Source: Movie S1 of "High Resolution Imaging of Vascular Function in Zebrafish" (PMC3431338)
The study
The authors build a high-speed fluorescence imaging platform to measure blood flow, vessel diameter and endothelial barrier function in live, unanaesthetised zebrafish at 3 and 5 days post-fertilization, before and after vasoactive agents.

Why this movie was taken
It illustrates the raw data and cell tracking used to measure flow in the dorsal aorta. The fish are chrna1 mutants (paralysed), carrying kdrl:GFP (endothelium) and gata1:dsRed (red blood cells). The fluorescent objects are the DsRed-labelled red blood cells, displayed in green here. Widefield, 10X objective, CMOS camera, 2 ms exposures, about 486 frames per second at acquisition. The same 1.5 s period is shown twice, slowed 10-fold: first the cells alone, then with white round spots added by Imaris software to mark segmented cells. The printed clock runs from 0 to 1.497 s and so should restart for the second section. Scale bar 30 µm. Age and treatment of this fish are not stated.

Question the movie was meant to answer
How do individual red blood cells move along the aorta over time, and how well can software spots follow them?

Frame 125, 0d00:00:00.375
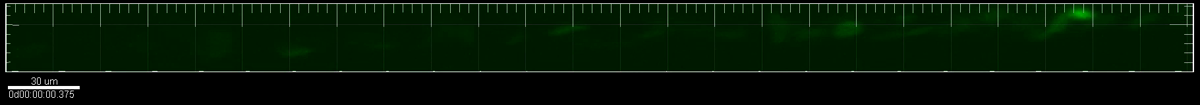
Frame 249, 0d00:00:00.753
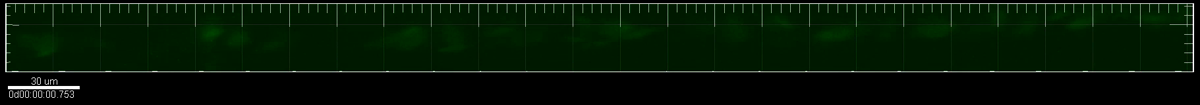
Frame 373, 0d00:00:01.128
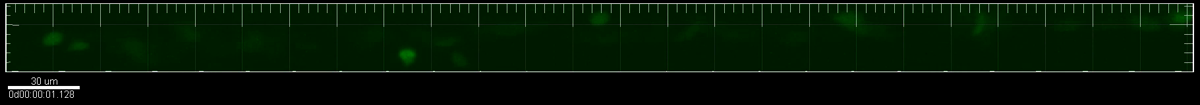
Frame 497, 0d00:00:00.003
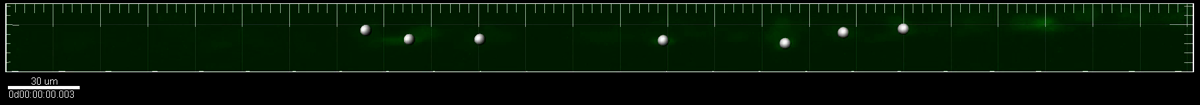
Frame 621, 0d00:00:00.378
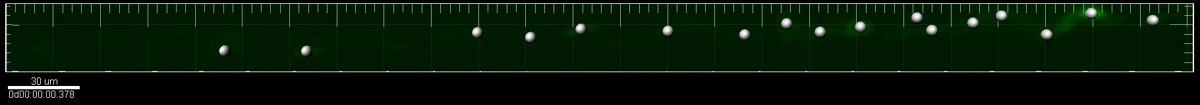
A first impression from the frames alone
A red cell caught near one systolic peak stays plugged for about 0.25 s and passes outward only as the next pulse rises. Seen: a bright marginal cell halts at about 1.0 s, rounds up with an outward taper and keeps its axial position through the whole run-off and trough while others pass. It lengthens outward into two lobes after flow starts rising at about 1.21 s and is gone by 1.34 s. An earlier cell left at the same spot at 0.41-0.46 s. Established: intersegmental arteries in larvae are about red-cell width. Inference: entry needed a pressure threshold, so the cell acted as a temporary valve that diastolic pressure could not clear and systole could. If so, branch perfusion is intermittent and set by single cells. The two lobes could also be the nucleus lagging at the constriction, or two overlapping cells. One release cannot separate pulse-driven entry from chance timing.

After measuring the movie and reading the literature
Red cell briefly held at an artery branch
In one zebrafish larva, one of about 35 objects seen entering side branches of the aorta was held at the branch mouth for about a quarter of a second and moved in just after the next heartbeat began to raise flow, but an earlier cell had entered the same mouth between beats without stopping, so one event cannot show that the pulse opened the way.

The main test cannot be run: the movie holds one prolonged stop, so release by the pulse cannot be separated from chance. Movement onset within 35 ms of an upstroke would occur by chance about one time in nine.

Larval segmental arteries are about as wide as the red cells entering them, so each entry is a squeeze. Of 35 detected entries at five mouths in this fish, one was held. The outer part of its mouth stayed occupied for 327 ms including exit; the longest elsewhere was 30 ms.

The observation stands. A bright cell stops at 1.00 s near peak flow, rounds up and tapers outward. It moves little more than a micrometre along the aorta while flow falls about five-fold, retreats slightly at the trough, then advances from about 1.23 s as flow rises; it is gone by 1.345 s. The site is one of several narrow branches, as Fig 1 would predict, and the next branch passes cells meanwhile.

The interpretation is weaker. At this mouth, one of two entering cells was held; the other went in during run-off without halting, so the vessel has no fixed systolic threshold. Transits occur in every part of the cycle, with more in the middle and late parts. If pressure mattered, it mattered for this cell's size, posture or a partner.

Whether one or two cells plugged the mouth is open. A dim shoulder appears behind the arriving cell, and the lobe left behind resembles the earlier whole cell in brightness and area. But a control went against my use of brightness: 10 of 16 isolated objects varied by at least 25% along their path. A bridge also joins the lobes, and red cells in Fig S2 have narrow ends. Four close successions at other branches passed without a hold.

Seen: hold, taper, retreat, advance, two lobes leaving in turn. Untested: cause of the hold, cause of release, blockage of plasma, wall opening. Valve and intermittent perfusion are therefore not shown.

The paper says that cells which did not move or entered segmental vessels were excluded; none of its figures, all opened, plots such an event. The nearest paper opened, PMC5747476, already shows occlusion of these arteries by single cells and reduced entry of followers; lingering at bifurcations is also known. What is left is one millisecond record of a hold and its timing. Recording hundreds of entries with wall, plasma and nuclear labels would test it.

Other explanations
1. One large, bright or less favourably oriented cell deforming slowly through the mouth, the lobes being a stretched cell body (about 45-50%, a version of the main explanation). For: bridge between lobes; brightness of isolated objects varies this much anyway; red cells in Fig S2 are elongated with a central nucleus and narrow ends. Against: leftover lobe is the size of a whole cell.
2. Two overlapping cells leaving one after the other (about 45-50%, the other version). For and against as above. Also against coincidence as a sufficient cause: 4 close successions (under 40 ms; three at branch 205, one at 985) went through without a long hold, though those cells did not overlap.
3. Lingering on the branch apex between aorta and branch rather than plugging (about 20%, overlapping). For: creep and retreat. Not separable without the wall.
4. Release unrelated to the pulse (about 35%). For: n=1, chance about 0.11, transits in all phases. Against: movement begins as flow rises.
5. Transient wall adhesion (about 10-15%): not excluded.
6. Artefact (under 2%): it arrives and leaves as a moving object, frames differ, and the replay shows it. Whole-tissue pulse motion could explain the small retreat, but not the 327 ms hold.

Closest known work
PMC5747476 (opened in passages), Chang et al. 2017, nearest: tagged red cells in zebrafish segmental arteries of the same width (both 6 um), near-blocking of the vessel by a cell, fewer entries while a cell is inside (mean transit 0.3 s), fluxes varying with the cardiac cycle. Same: vessels, occlusion by single cells. Different: typical time resolution 0.1 s, pulsatile effects neglected in the model, no single cell held at the mouth described in the passages read.
PMC13351919 (opened in passages): cells lingering at bifurcations in vivo, slow contact with the apex for at least 80 ms counted as interaction. Same: long dwell at a branch. Different: mammalian vessels, no phase-timed release in the passages read.
PMC10721208 (opened in passages): pulsatile cell-and-plasma model of the zebrafish trunk; no mouth hold in the passages read.
PMC11480766, PMC6750893 (search openings only): lingering in microchannels; red cells equalising flow at bifurcations.
Left as new: only the millisecond record of one hold at the mouth with its timing against the pulse.

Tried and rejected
Fixed pressure threshold of this mouth: rejected by the run-off entry.
Entry locked to systole: not supported; 4, 6, 10, 9, 5 transits per fifth of the cycle; Rayleigh R=0.31, p about 0.04, excess in mid-to-late cycle; events in one fish are not independent and detection favours slow flow.
My own first reading that the brightness step makes two cells probable: withdrawn after the control, 10 of 16 isolated objects vary by 25% or more; some of these may themselves be overlapped by other cells. Single-frame rises of 25% or more are rarer, 5.5% of 218 steps.
Coincident arrival as sufficient cause: weakened by 4 close successions without a hold.
Event at 0.72-0.75 s as a third entry: rejected, that cell continues down the aorta.
Software spots to count cells: uninformative.
Tissue motion as cause of the small retreat: not testable, no static landmark.
Sums at frames 291-305 and 329-333: discarded, neighbouring cells merge with the target.

